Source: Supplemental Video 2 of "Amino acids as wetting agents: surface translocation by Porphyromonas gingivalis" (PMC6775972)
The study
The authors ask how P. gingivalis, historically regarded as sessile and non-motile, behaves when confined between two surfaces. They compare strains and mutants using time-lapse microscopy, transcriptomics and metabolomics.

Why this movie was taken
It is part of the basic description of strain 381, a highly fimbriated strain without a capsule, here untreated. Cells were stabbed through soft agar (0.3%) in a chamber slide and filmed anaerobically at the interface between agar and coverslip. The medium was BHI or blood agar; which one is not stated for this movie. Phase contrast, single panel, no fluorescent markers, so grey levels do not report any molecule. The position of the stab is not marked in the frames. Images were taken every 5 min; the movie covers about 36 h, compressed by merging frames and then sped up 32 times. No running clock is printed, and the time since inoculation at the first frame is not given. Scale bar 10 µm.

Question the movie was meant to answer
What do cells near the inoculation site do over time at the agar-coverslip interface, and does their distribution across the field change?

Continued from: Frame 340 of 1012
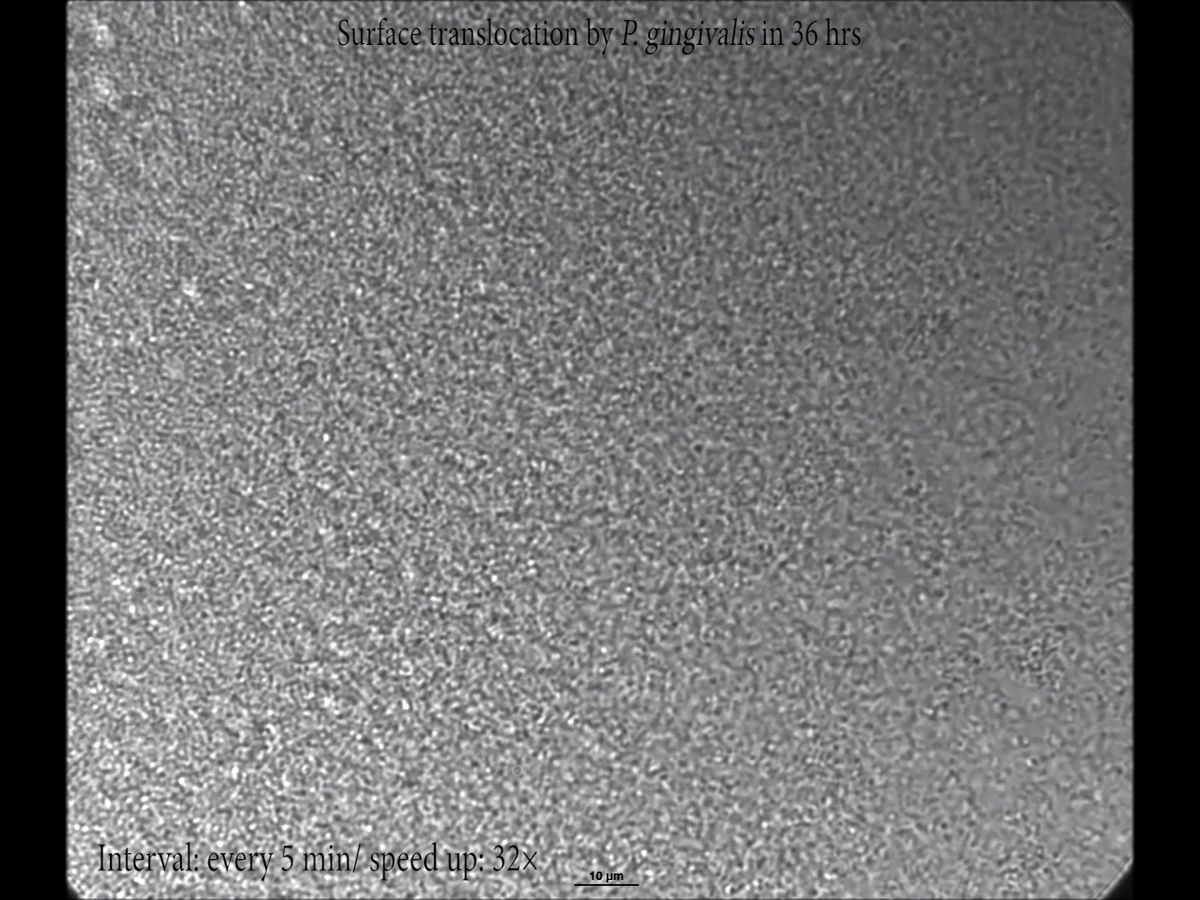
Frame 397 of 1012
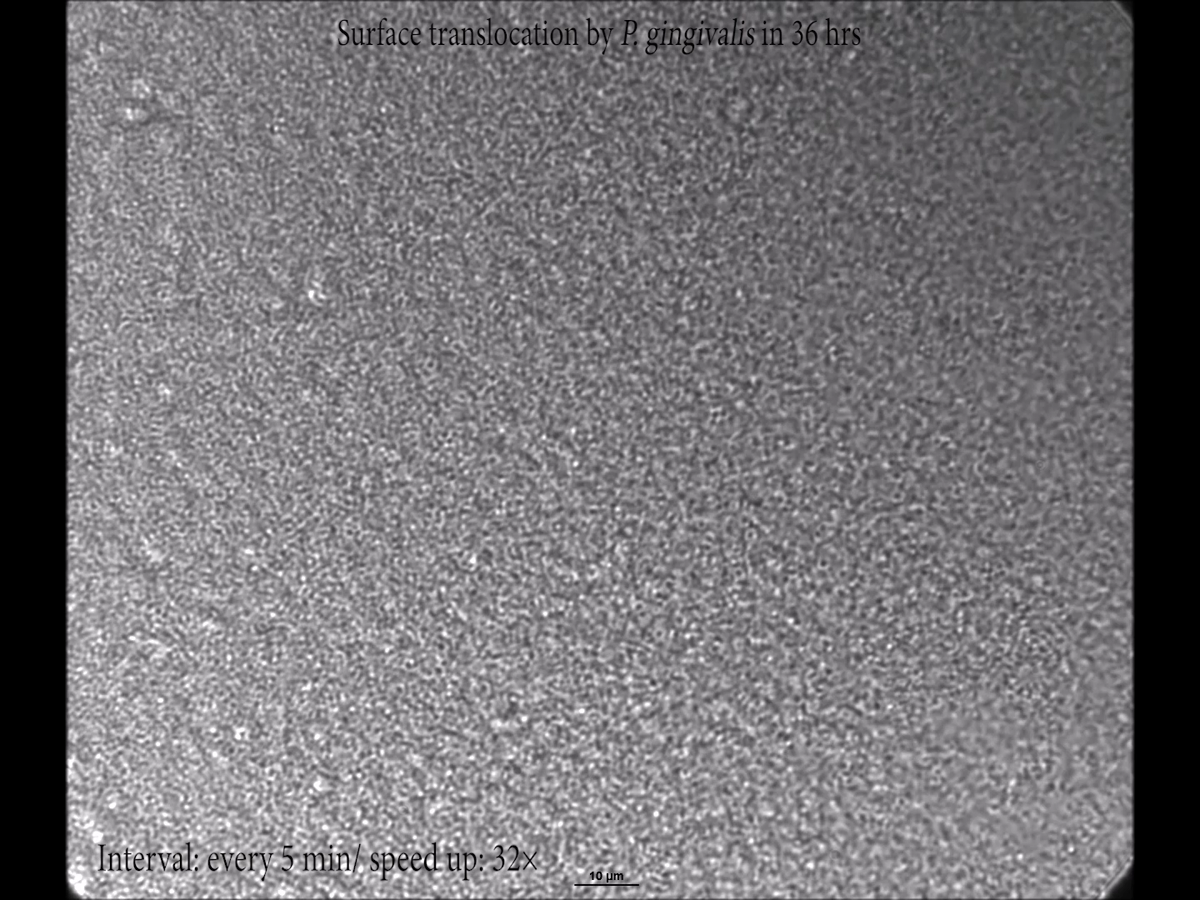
The bacteria have now carried crowded cover almost to the far limit of the field, some 160 µm from the original margin, so the one-sided distribution is nearly gone. After another held image, a single step fills most of the ground that was still thin, leaving only small, faint patches near the far edge.

Behind it, the source-side population shows a finer, more even, lower-contrast texture, and this zone has itself widened outward. Continued division or arrival is probably stacking cells several layers deep, although a focus change could contribute. Separate rods and chains can no longer be followed there.

A few bright clumps, probably aggregates or cells raised off the glass, now lie farther from the source than those seen before. One resembles an earlier clump displaced outward by about 20 µm, but others do not match the same shift. If it is the same clump, the layer may be moving unevenly, through growth pressure, migration or fluid creep; new clumps forming would look alike.

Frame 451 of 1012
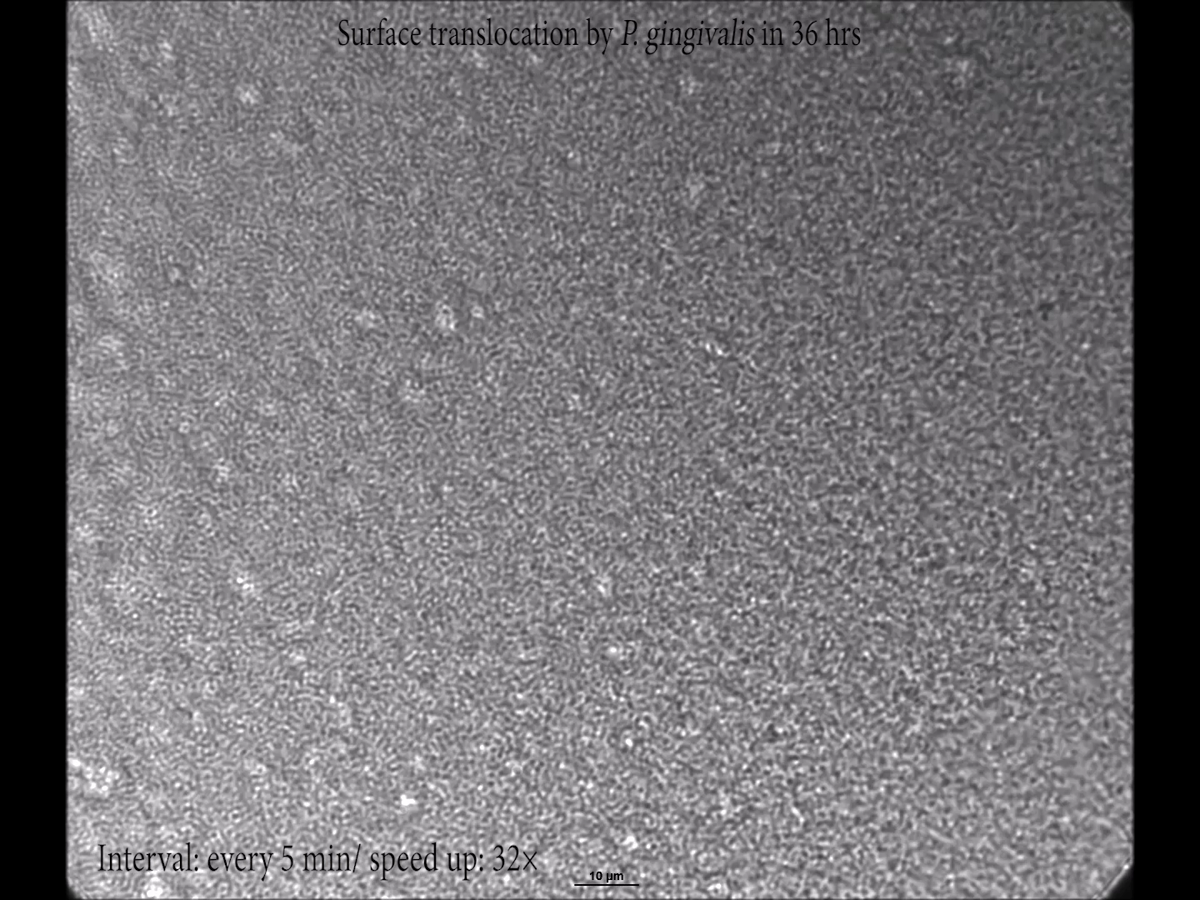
The bacteria have closed the last thin ground, so crowded cells now cover the whole visible field and its original one-sided distribution has become a difference in layer structure. Again this came as one step after a held image. The finer, lower-contrast texture now reaches roughly 70–90 µm from the source margin, while farther out the cells still form a coarser mesh. Thickening therefore seems to follow the same outward path as colonization, probably through division or arrivals stacking cells, though a focus difference could contribute.

Bright clumps are more numerous, especially in the source half. They are probably aggregates or cells lifted off the glass, and fimbriae could hold them together. A few resemble earlier clumps moved outward by about 20 µm, making coherent movement of the layer more plausible than before. Growth pressure, collective migration, fluid creep or a stage shift could all produce that, and new clumps could mimic it.

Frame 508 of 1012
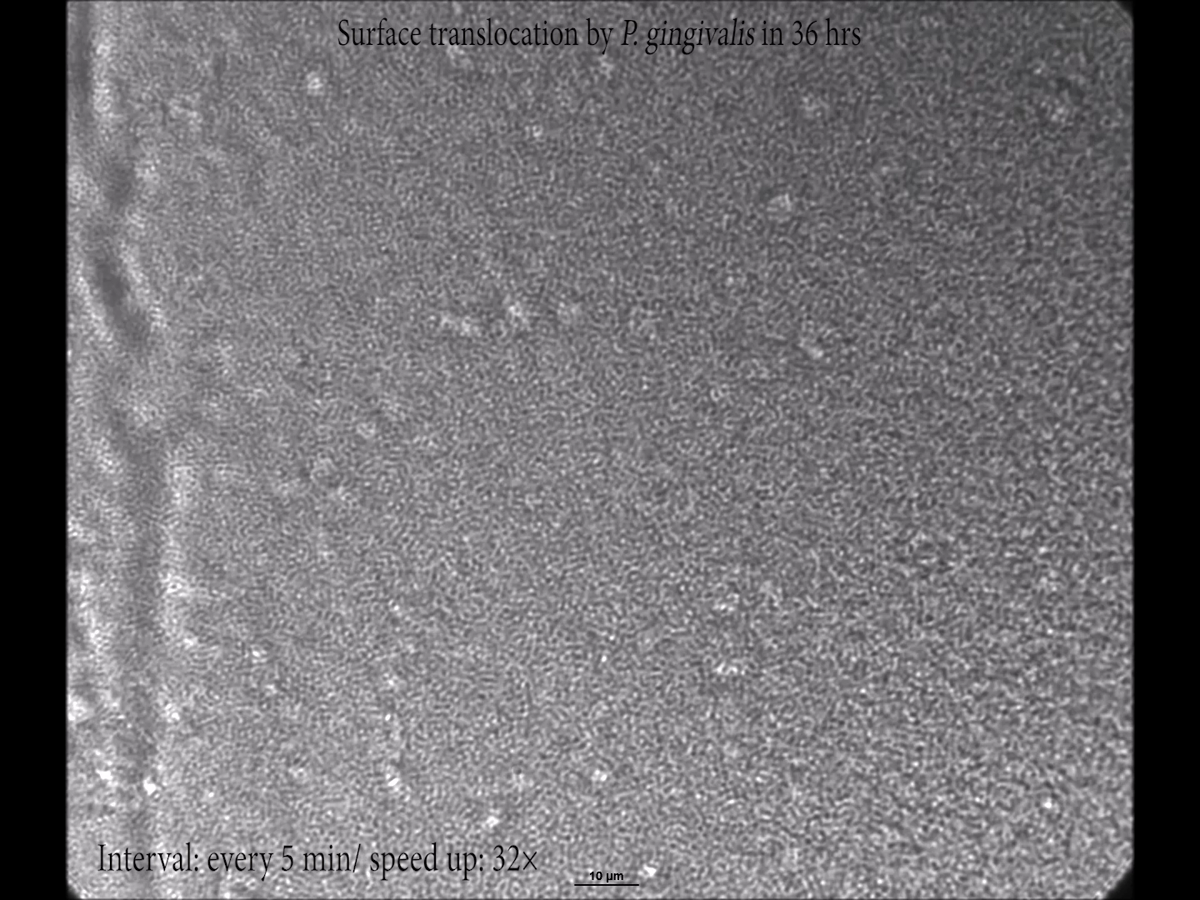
The bacterial layer now seems to be moving outward as a connected sheet, not only gaining cells. After a held image, one step carries many recognizable clumps away from the source, including a row of three in mid-field. If the matches are right, they moved about 10–19 µm by unequal amounts, the least near the source. This makes a pure stage shift or chance new clumps less likely. Continued division or arrivals probably push the mass from behind, with fimbriae perhaps keeping clumps together, though collective migration or fluid creep could contribute.

Near the source margin, a long furrow with bright flanks has appeared, roughly parallel to the front. The crowded sheet may have buckled or piled into a ridge under growth pressure. Equally, it could be an agar crack or the stab edge, newly formed or carried into view, since it lies about as far inside the field as the clumps moved. The fine, probably stacked texture reaches farther outward, leaving the coarser mesh mainly in the far part.

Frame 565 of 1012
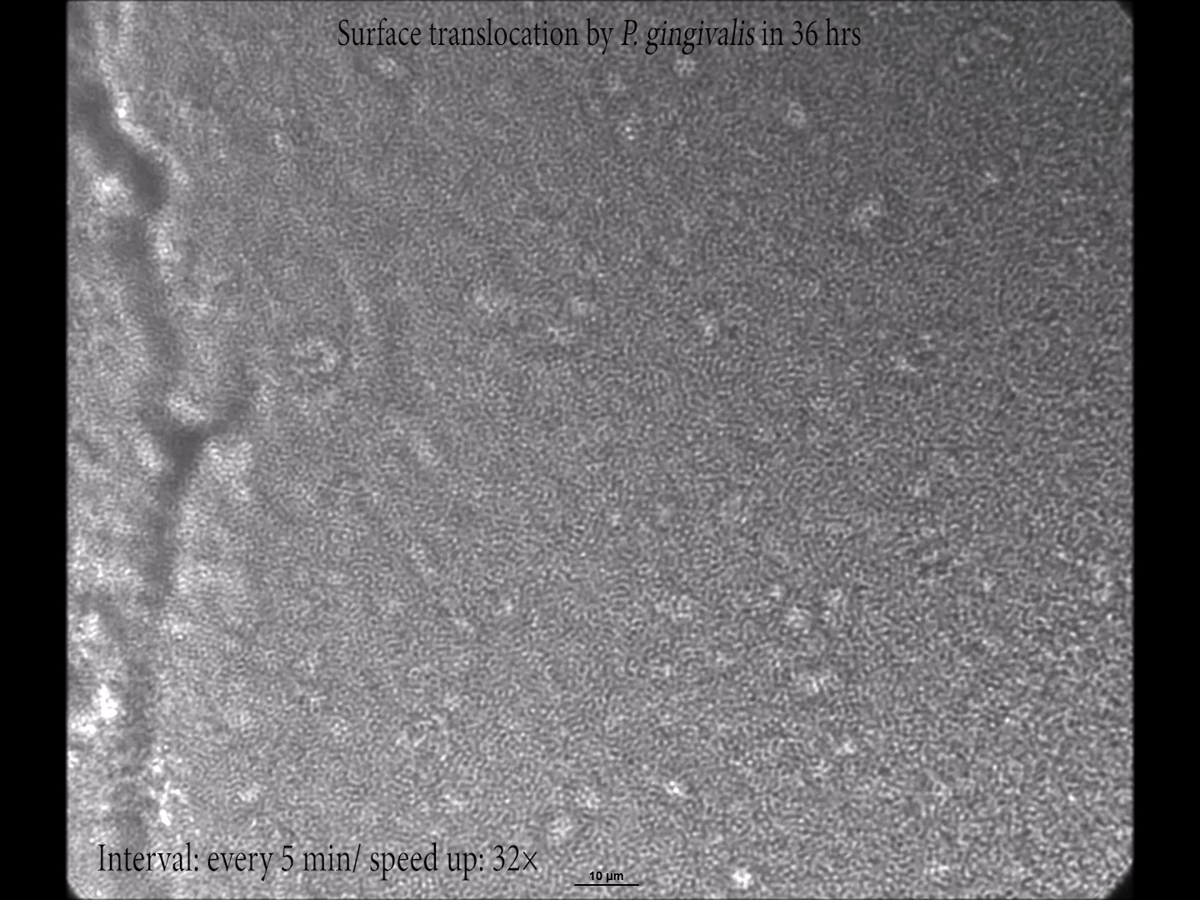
The bacterial sheet keeps creeping outward while its source side deforms more strongly. After a held image, one step carries many matched clumps about 10–15 µm away from the source, including a widely spaced pair in the lower mid-field. The furrow has become darker, more continuous and forked, yet its middle has moved only about 6 µm and its lower end hardly at all. This mismatch further weakens a pure stage shift, and the idea that the furrow is simply riding along with the layer.

New cells probably add pressure behind the sheet, folding crowded, perhaps fimbria-bound layers against the agar; faint curved bands just beyond the furrow could be smaller wrinkles. However, the furrow could instead be a fissure opening where the moving sheet parts from a more anchored mass, or a spreading agar crack, since phase contrast doesn't show its depth. The fine, probably stacked texture continues to replace the coarser mesh farther out. Growth pressure, collective migration and fluid creep all remain possible.

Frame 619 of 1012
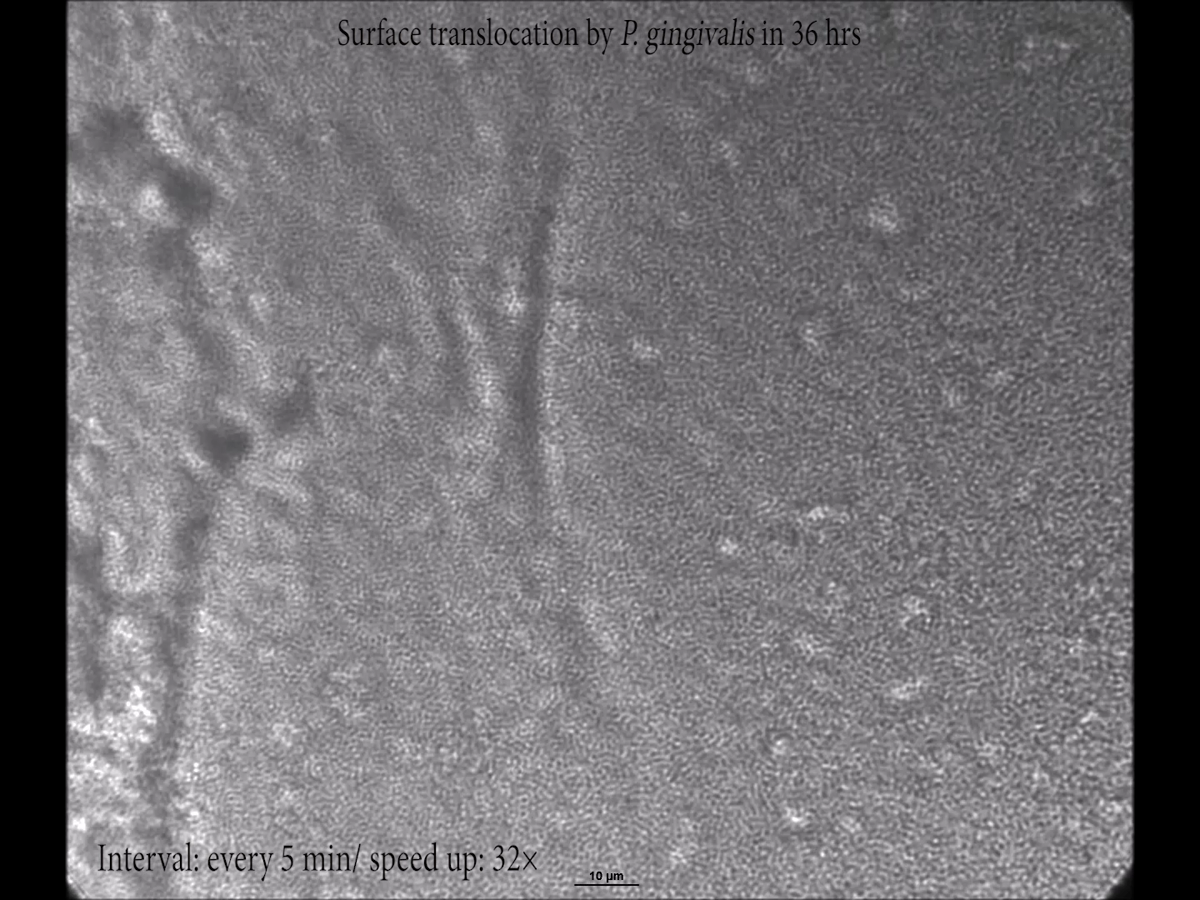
The bacterial sheet is now creasing well inside its interior as it moves outward. After a held image, one step brings a furrow roughly 80 µm long, about 70 µm from the source margin and roughly parallel to the old front, with shorter curved bands beside it. Those bands are probably the earlier faint ones, deepened while carried outward. Several roughly parallel creases make a stab edge or lone agar crack less likely, and fit repeated buckling as new cells crowd the agar-covered layer.

Matched clumps moved about 10–17 µm, but the old furrow only 4–7 µm, so the sheet is not moving rigidly. Clumps flanking the new furrow did not draw together and may have separated slightly. Folding alone should shorten that distance, so growth must add area as well, or the furrow is a split in a stretched sheet, perhaps joined elsewhere by fimbriae. Near the source, the old furrow has broken into dark patches, suggesting continuing local deformation. Growth pressure, collective migration and fluid creep could still contribute.

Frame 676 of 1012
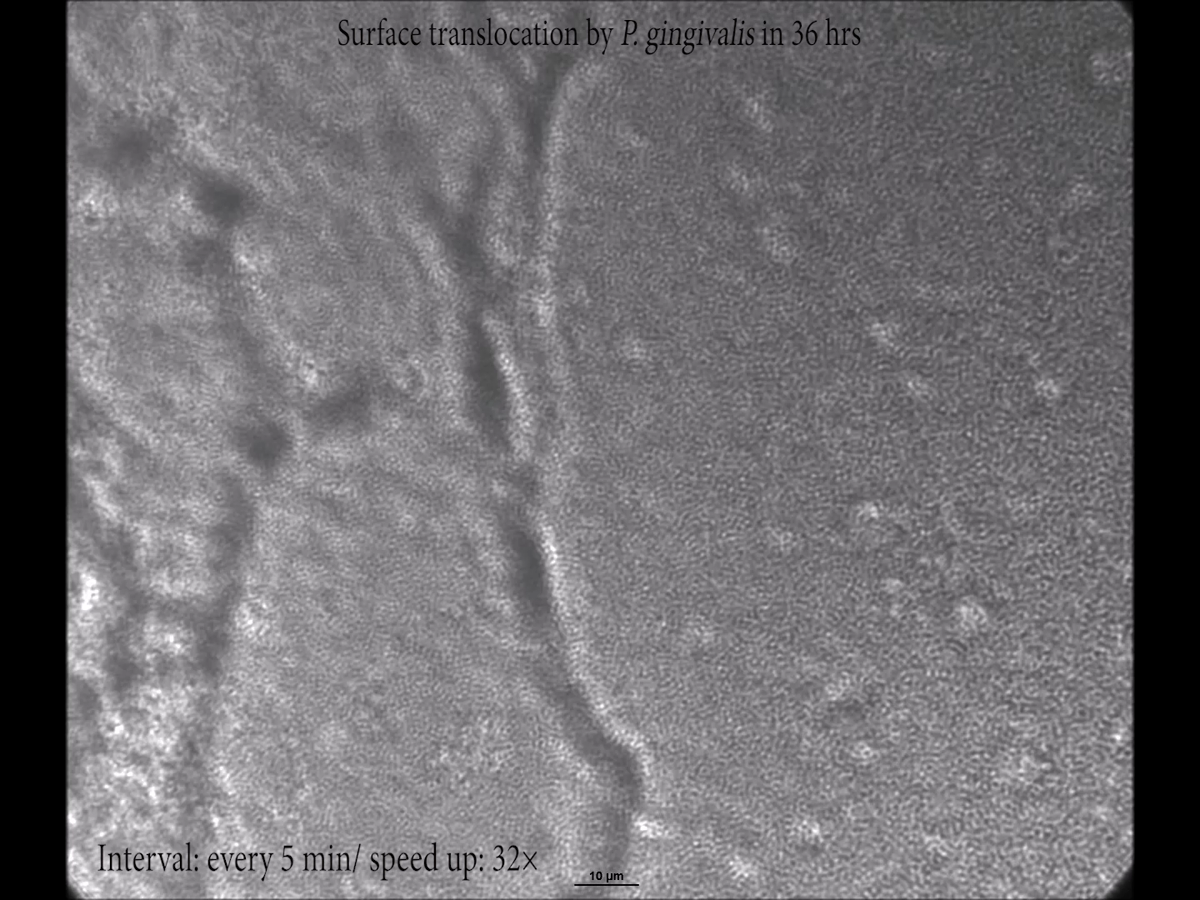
The bacterial sheet is now crumpling along one long zone. After a held image, one step links the interior furrow, a curved band just behind it and the lower segment into a crease more than 120 µm long, crossing nearly the whole visible sheet. The dark patches of the old furrow moved 6–7 µm outward and the curved band about 5 µm, while the interior furrow itself stayed put or slipped slightly back. The band has therefore closed onto the furrow and now forms the darkest middle stretch of the crease, as expected if division or arrivals drive crowded layers into a barrier. This favours compression over the stretching split raised earlier, and the two clumps probably flanking the crease have now drawn closer.

The source side is brighter and more streaked up to the crease, so it may be thicker or overriding the outer layer, although phase contrast cannot show height. Beyond it, several matched clumps moved about 8–11 µm while one beside the crease hardly shifted. The outer sheet must therefore be gaining area, probably by growth, or thinning; migration and fluid creep remain possible contributors.

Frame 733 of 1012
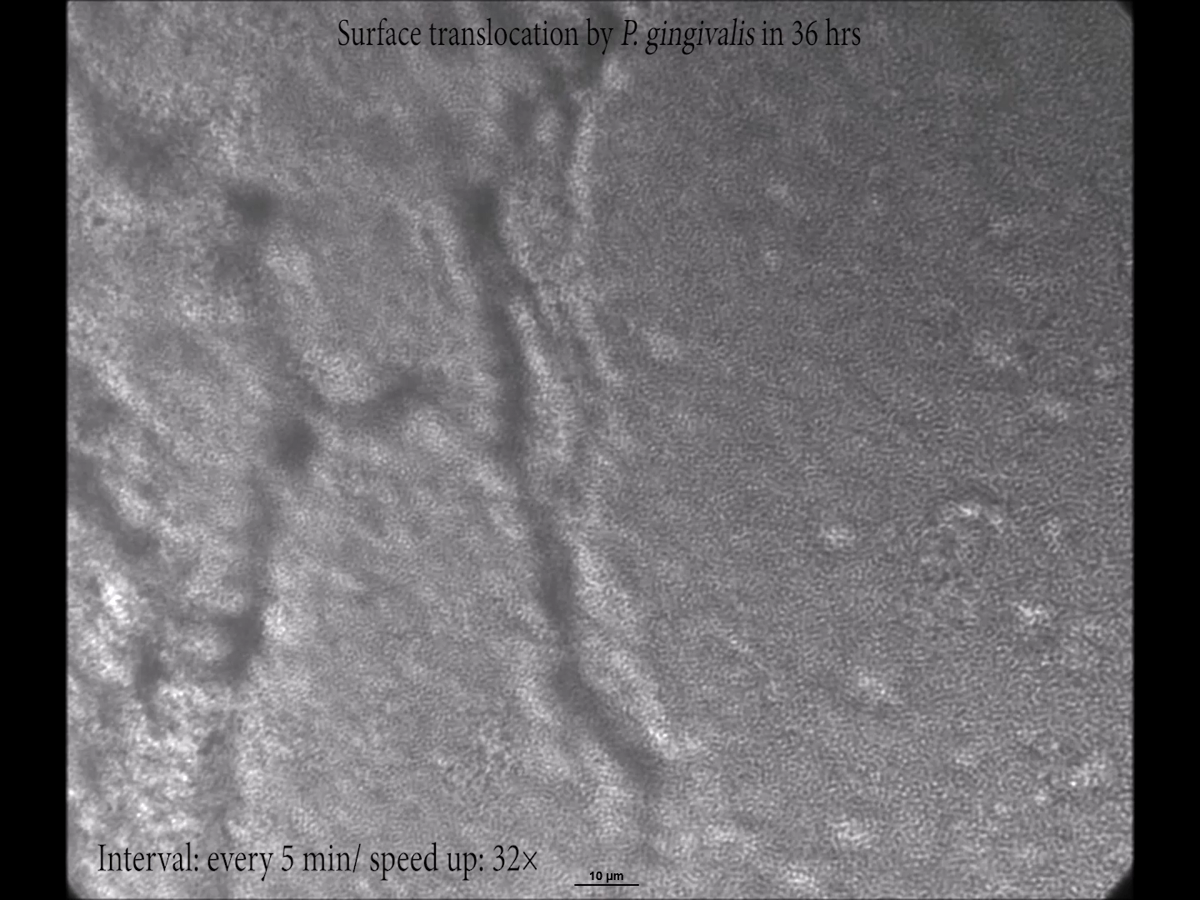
The inner sheet and its crease now advance together, so compression behind the crease has eased. After a held image, one step carries the old furrow's dark patches and most of the main crease about 4–5 µm outward, leaving the ground between them nearly the same length. The barrier I suggested earlier is therefore not fixed; the crowded layers have probably pushed it along, or the outer sheet has given way. The inner step is smaller than the previous 6–7 µm, so the drive from the source side may be weakening.

The crease is also broadening. Its sharp outer flank has split into several fine strands above and a wide, streaked band below, probably as more of the adjoining layer folds or is overridden, though defocus could soften edges. Nearer the source, a side branch has lengthened across the main folds, suggesting pressure in more than one direction.

Beyond the crease, likely clump matches moved about 5–10 µm, mostly faster than the crease itself. The outer sheet must still be gaining area or thinning, so growth, migration and fluid creep all remain possible.

